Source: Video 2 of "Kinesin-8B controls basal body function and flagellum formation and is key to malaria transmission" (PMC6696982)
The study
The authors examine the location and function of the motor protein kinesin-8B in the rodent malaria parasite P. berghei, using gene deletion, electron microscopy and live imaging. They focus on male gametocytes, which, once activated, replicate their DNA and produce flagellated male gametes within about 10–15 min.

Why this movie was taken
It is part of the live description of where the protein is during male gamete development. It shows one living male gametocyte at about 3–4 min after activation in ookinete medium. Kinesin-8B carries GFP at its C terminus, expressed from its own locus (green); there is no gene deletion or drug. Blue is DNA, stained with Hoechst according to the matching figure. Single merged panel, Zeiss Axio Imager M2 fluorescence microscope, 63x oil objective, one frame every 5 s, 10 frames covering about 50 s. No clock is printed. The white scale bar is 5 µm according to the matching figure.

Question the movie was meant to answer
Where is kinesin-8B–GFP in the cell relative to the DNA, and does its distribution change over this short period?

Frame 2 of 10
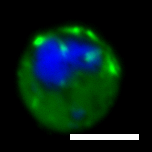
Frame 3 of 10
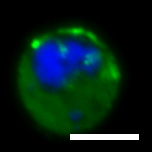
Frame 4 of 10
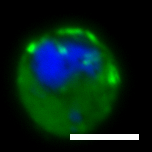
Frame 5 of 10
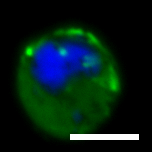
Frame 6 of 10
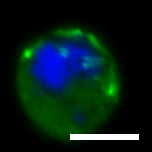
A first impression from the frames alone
Kinesin-8B is densest at the outer, advancing end of young arms. Seen: several arms have a bright outer end and a thin, dim trail to an origin shared with neighbouring arms, and the flank ends advance in almost every interval. The rear of the faster flank arm dims while its trail persists, so the bright part is not a free structure. Known from work cited in the notes: the P. berghei motor domain is plus-end directed at about 0.04 µm/s in vitro, and SAS4 lies at the centre of four kinesin-8B foci. Inference: motor may collect at growing axoneme plus ends, where it could regulate length or help assembly. It may instead mark a zone of construction that moves outward, or the ends may look bright because they lie along the optical axis.

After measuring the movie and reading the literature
Kinesin-8B is brightest at outer arm ends
In one malaria parasite starting to build male flagella, all six measured arms carry the motor kinesin-8B most brightly at their outer ends, and a second, earlier cell shows the same layout less strongly; whether these ends are growing microtubule tips was not tested.

When a Plasmodium male gametocyte is activated it builds eight flagellar cores (axonemes) inside its cytoplasm within minutes, without the usual flagellar transport system. Kinesin-8B is needed for this. The source paper reads its early pattern as dots marking basal bodies, which duplicate, separate and sprout fibres.

What was not tested comes first. The movies have no tubulin or basal body channel, no depth information and no motor-dead control. The true microtubule end, and the cause of any enrichment, are unseen.

What is seen is that the dots sit at the outer ends of arms, with trails running inward to a centre shared with neighbours. In this cell the end was clearly brighter than mid-arm in all ten frames for six of six arms, even when the hand-placed centre was shifted at random. The two flank arms lengthen at about 0.02 and 0.04 µm/s, and their ends move away from the cleft ends in nine of nine intervals. On both flanks the rear dims while the end stays bright.

The pattern is not uniform. Only six of twelve arms across both movies lengthen in at least seven of nine intervals, and part of the lengthening is the centre receding. Rear signal rises in three arms, and the ends of two arms here dim. In Video 1, an earlier cell, the layout repeats, but only one of six arms passes the strict test in every frame, and one shared centre is itself bright.

Independent work fits a distal reading. SAS4, a basal body protein, lies at the centre of the kinesin-8B foci without overlapping them, and each basal body tetrad already carries growing axonemes at 1-2 minutes. This makes the reading of the dots as basal bodies unlikely, but does not prove they are axoneme ends.

The claim that motor gathers at plus ends is only partly supported. The motor domain moves toward plus ends at 41 nm/s in vitro but also shortens microtubules. A moving assembly zone, or more microtubules at the end, would look the same. Ends tilting in depth remain possible, especially on the flank arms: end width was no broader than mid-arm in nine of twelve arms, and the left flank is one of the exceptions.

A kinesin-8 at cilia tips is known for KIF19A (abstract). The nearest opened paper is the SAS4 study; what remains new is the intensity profile and tracking of the ends. Searches found no tip report for Plasmodium kinesin-8B, but Depoix 2020 could not be read. By 4-6 minutes fibres are labelled along their length, so the pattern is probably transient. Deciding test: kinesin-8B, tubulin and SAS4 together in expansion microscopy at 1-4 minutes.

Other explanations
1. Arms turning along the optical axis at their ends: 20% as main cause. Against: bright ends on arms of many directions, rim and interior, in two cells; end width no broader than mid-arm in 9 of 12 arms. For: single-plane widefield, rim arms must curve in z, and in 3 of 12 arms, including the left flank (0.62 vs 0.59 µm), the end is slightly broader. Conserved arm total does not discriminate, since a tilted filament would conserve it too. Not excluded for the flank arms.

2. Bright foci are the basal bodies moving apart (source paper's reading): 12%. Against: SAS4 is central and does not overlap; tails point inward to a shared centre. For: no basal body marker in these movies.

3. A moving assembly zone or pool of subunits carrying kinesin-8B, rather than motor walking to ends: not separable here; it is part of the 55%.

4. More microtubules at the outer end at a constant kinesin/tubulin ratio: 13%. Needs tubulin; not excluded.

5. Cell drift or shape change: contributes to lab-frame speeds, and hub recession contributes to arm length, but flank separations within each group rise with r=0.99 and brightness ratios do not depend on drift. Rejected as main cause.

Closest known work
Nearest opened paper: PMC9098390 (text only): SAS4-GFP at the centre of kinesin-8B-mCherry foci, 'nonoverlapping distinct, though connected'. Same geometry. What is left as new: end-to-origin intensity profiles, rear dimming and outward tracking of the bright ends; the passages read do not call the foci axoneme ends.
PMC6696982 (source, opened): same movies, foci named basal bodies.
PMC9669022 (opened): plus-end motility and depolymerisation in vitro; motor placed at basal bodies and along the flagellum.
PMC8789139 (opened, passages): basal body tetrads with growing axonemes at 1-2 min; no kinesin-8B imaging in the passages read.
PMC10719364, PMC12092005, PMC11933671 (opened, passages): kinesin-8B-mCherry as basal body/axoneme marker; no tip claim found.
PMC9333250 (passages) and PMC4519137 (abstract): no tip claim.
PMC5045296 (search abstract only, not opened): the kinesin-8 KIF19A accumulates at cilia tips and controls length; known kind of behaviour.
Depoix 2020 was not found in the search and not read; it may contain localisation data.

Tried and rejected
Drift as main cause (flank separations still rise). Saturation as the source of bright ends (it flattens them). Hub placement error (40 jitters per frame): rejected for 6 of 6 arms here, not for 5 of 6 in Video 1. Narrow-versus-broad arm effect (width-integrated end:mid ratios stay above 1.5 in all 12 arms). Sharper fall-off beyond the end than behind it: 11 of 12 arms (right top is the exception), but this is affected by blur and curvature. First end-centroid script failed on saturated patches; only the repaired run is used. Universal rear dimming was rejected: mid-arm signal rose in Video 1 A and F and in the right cleft arm. Extension to later stages was rejected from Figs 3A and 4A.

